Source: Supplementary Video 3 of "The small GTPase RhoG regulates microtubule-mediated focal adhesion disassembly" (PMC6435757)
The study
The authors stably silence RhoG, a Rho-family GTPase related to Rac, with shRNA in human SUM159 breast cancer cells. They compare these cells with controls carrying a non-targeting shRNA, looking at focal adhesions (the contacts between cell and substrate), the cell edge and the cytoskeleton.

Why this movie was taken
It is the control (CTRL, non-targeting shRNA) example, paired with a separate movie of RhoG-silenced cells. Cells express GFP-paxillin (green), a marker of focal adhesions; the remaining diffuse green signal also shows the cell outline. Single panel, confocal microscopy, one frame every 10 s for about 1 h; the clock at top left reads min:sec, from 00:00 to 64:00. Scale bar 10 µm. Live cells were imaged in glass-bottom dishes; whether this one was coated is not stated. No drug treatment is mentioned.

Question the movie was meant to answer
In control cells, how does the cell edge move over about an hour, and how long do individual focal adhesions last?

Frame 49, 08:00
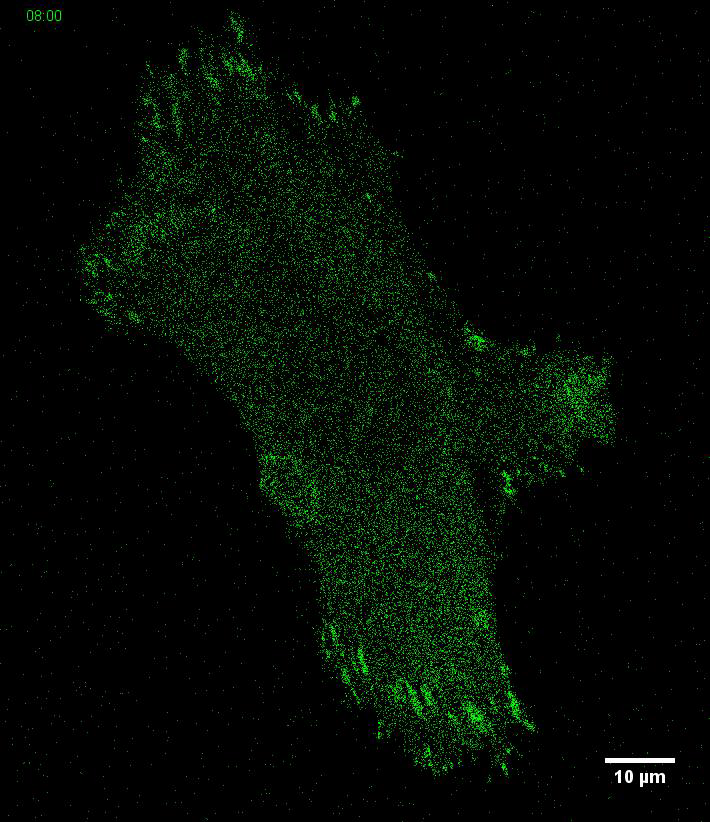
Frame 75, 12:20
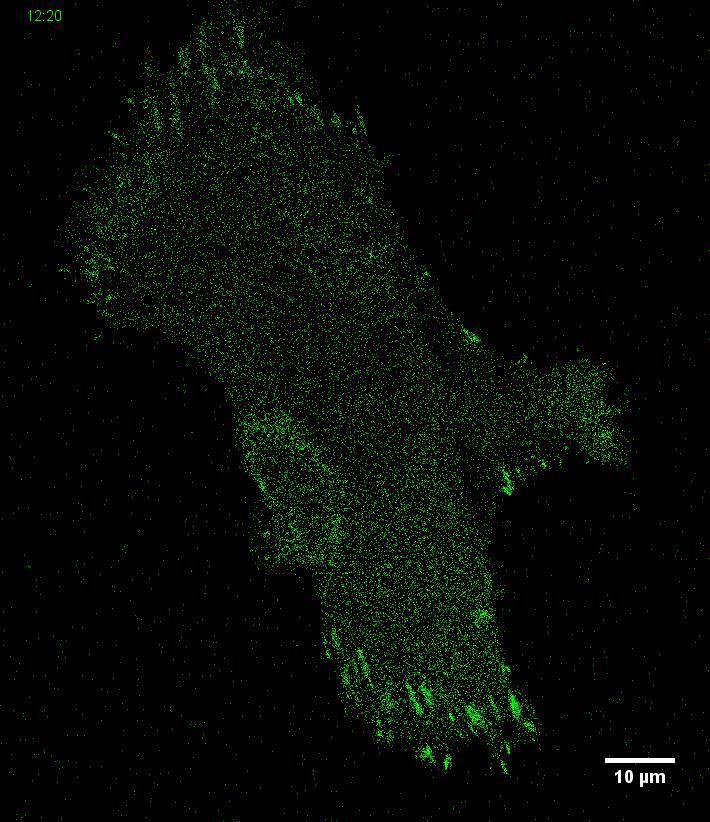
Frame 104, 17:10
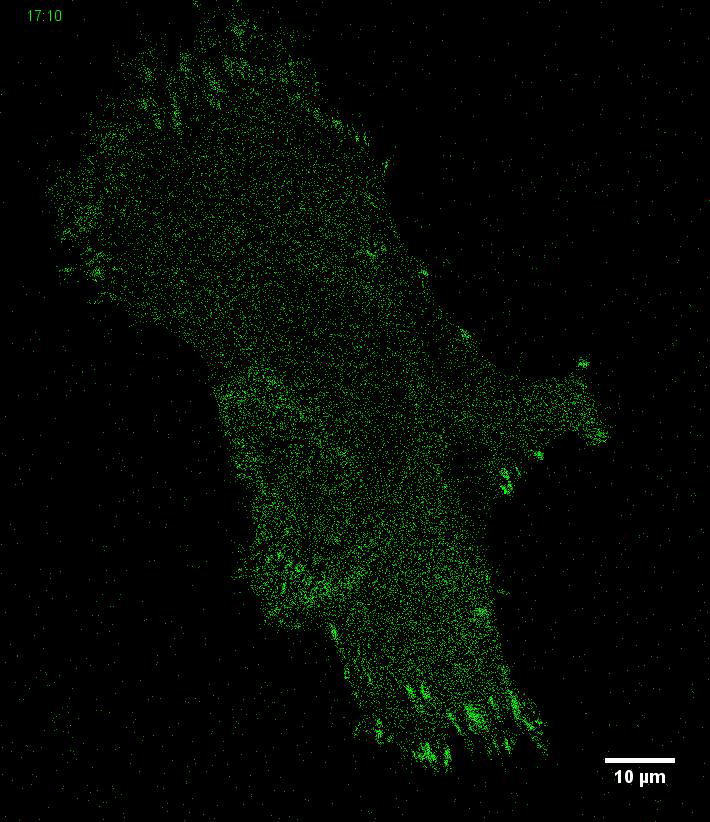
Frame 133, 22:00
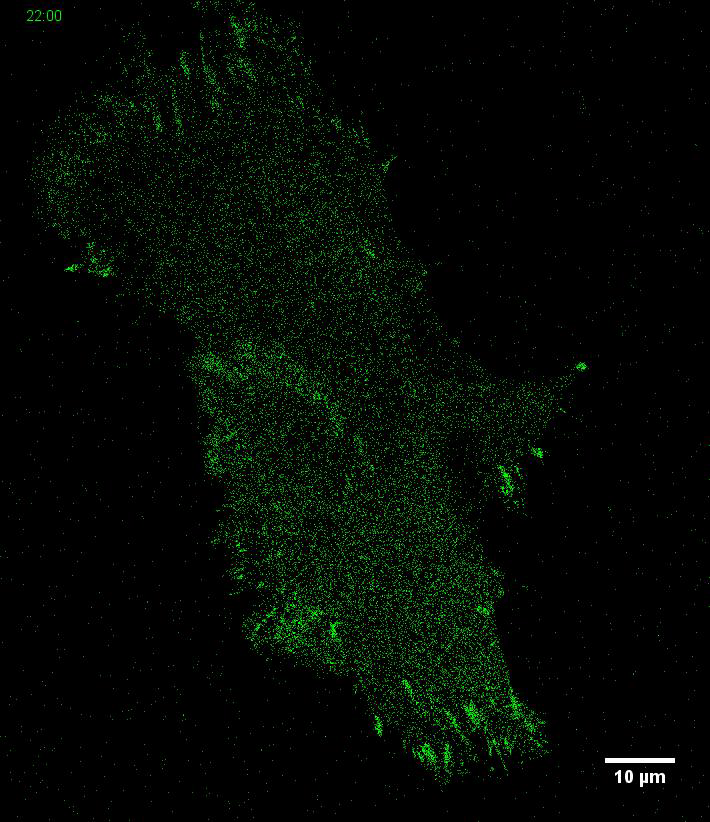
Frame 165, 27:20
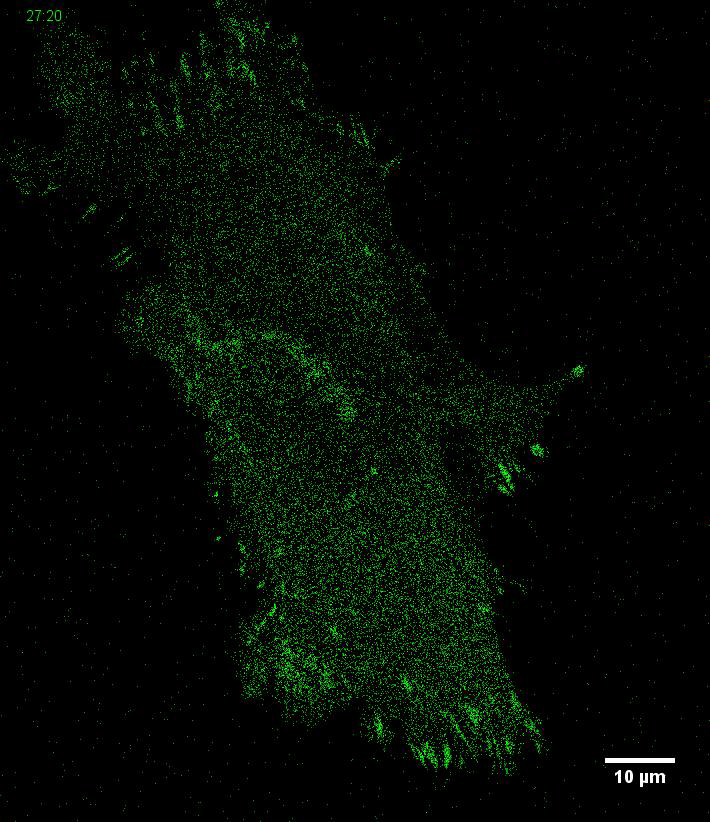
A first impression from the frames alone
All three new paxillin rings start at inward-curved, adhesion-poor flank segments, in the order left, right, left. Seen: the ring starts noted at about 05:00, 29:00 and 60:30 each lie on or near a concave flank, away from the adhesion-rich poles. Known: excitable actin waves have a refractory period and depend on membrane tension and curvature-sensing proteins. Inference: concave, weakly anchored cortex may be a preferred ignition site, and a whole-cell limit such as tension, membrane or a regulator pool could space the starts by roughly 24-31 min. Three events in one cell cannot establish a rule.

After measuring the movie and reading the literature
Paxillin rings: no proven preference for inward-curved edges
In one breast cancer cell, 3 of 3 clear travelling rings of an adhesion protein started in areas without adhesions beside broadly inward-curved sides, but one began well inside the cell, other patches began right at adhesions, and chance explains much of the pattern.

Everything here comes from one cell, and no other movie can test it. The decisive tests, many cells, an actin marker and imposed edge shapes, cannot be run; the chance comparisons that could be run do not establish a rule.

The control cell makes expanding rings of paxillin, and three that appear during the hour are unmistakable: left at about 3 minutes, right at about 28, left at about 58-59. The order reported is right; the first start is earlier than reported.

That all three start at inward-curved edge is only partly right. Over a 40-um stretch the nearest edge is drawn inward in 3 of 3, but 33-46% of the outline is, so chance gives this about 6% of the time. Over the few micrometres where a ring begins, the first site is flat or slightly bulging and the others mildly hollow. Only 2 of 3 start at the edge; the second begins about 7 um inside, by the nucleus, and reaches the edge six to seven minutes later.

The adhesion-poor part holds better: 3 of 3 have no adhesion within 5 um. Against it, 41-49% of the cell's area is equally bare, giving about 9% by chance, and with a looser adhesion threshold it drops to 2 of 3. Measured along the outline it is rarer, about 1%, but one ring is not on the outline. Faint new rings are also harder to see among bright adhesions, a bias I could not measure.

Three further patches, less ring-like, complicate the picture: one begins beside mature adhesions on outward-curved edge, one on an adhesion at a spike, and one where the first ring's old arc meets the edge. Counting them, 4 of 6 starts are bare and the 24-31 minute spacing disappears; even without them, gaps that similar arise by chance in 11%. For edge sites, curvature and bareness overlap and cannot be separated.

Three other paxillin movies show no clear ring birth. The paper's figures from these movies, Figs 2 and 4, measure adhesion lifetime and protrusion, not rings.

The nearest known work describes paxillin-bearing ventral actin waves at random sites in U2OS cells; similar waves in breast cancer cells merge with nearby edge, and dorsal ruffles start from points and recur on disk-shaped cells. I infer ordinary excitable waves with scattered starts (about 65%), with bare cortex as a permissive factor possible (about 15%) and ignition by edge curvature unlikely (about 7%). That the rings are actin waves is itself untested.

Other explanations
1. Bare, weakly anchored cortex permits clean ring starts. For: 3 of 3 rings, 4 of 6 starts have no adhesion within 5 um. Against: 2 of 6 start on adhesions; chance about 9% by area; depends on the adhesion threshold; detection bias. About 15%.
2. Inward edge curvature ignites rings (the reader's reading). For: broad inward edge at 3 of 3. Against: ring 1 locally flat or convex, ring 2 7 um inside, 2 of 6 starts on convex edge. Not separable from bareness for edge sites: bare outline is commoner on inward than outward edge (38 v 1%, 31 v 27%, 40 v 8% at the three frames). About 7%.
3. Whole-cell refractory or resource limit spacing starts by 24-31 min. For: two similar gaps. Against: patches start in between (about f154, f256, f282); gap similarity 11% by chance. About 5%.
4. Ring 2 is a daughter of ring 1's surviving arc. For: the two fuse by about f200. Against: 9-10 um apart at onset (read from the images) with no bright bridge. About 15% for that ring alone; compatible with the best explanation.
5. Imaging artefact. Against: no repeated frames, local, moving, ring-shaped. Under 3%.

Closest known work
Nearest, PMC3206032 (opened): paxillin-bearing ventral F-actin waves in U2OS; integrin waves form at random ventral sites, away from the edge; curvature not tested. What is left as new here is only a start-site map of 3 rings in one SUM159 cell. 
PMC4370635 (opened): self-expanding paxillin-associated ventral rosettes/waves in MDA-MB-231 breast cancer cells that merge with the edge when formed near it; no start-site map. 
PMC4289068 (opened): circular dorsal ruffles start from points, merge, annihilate and recur on disk-shaped cells, which have no concave edge; wavefront (not edge) curvature does not predict velocity. 
PMC11079865 (opened): PIP3 waves in Dictyostelium pinned on bent membrane; guidance, not ignition at a concave flank. 
Abstract only: PMC3080874, PMC8479871, PMC8185649, PMC7140849, PMC5481797 (curvature-driven or bistable wave models; WAVE complex at saddle curvature).

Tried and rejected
Local curvature at several scales: a claim of local concavity fails for ring 1. Bareness against an area null and at three adhesion thresholds: weakens the claim (41-49% of the area is bare; ring 1 fails at the loosest threshold, though those detections may be noise). Automatic space-time wave detection: found ring 1 at f26 and ring 3 at f363 but fused ring 2 with ring 1's component and picked up pole adhesions, so starts were also set by eye. Wave-area fraction in the knockdown is lower (0.014-0.023 v 0.023-0.052) but contaminated by adhesions; hint only. A bridge from the old arc to ring 2 was not seen at onset.

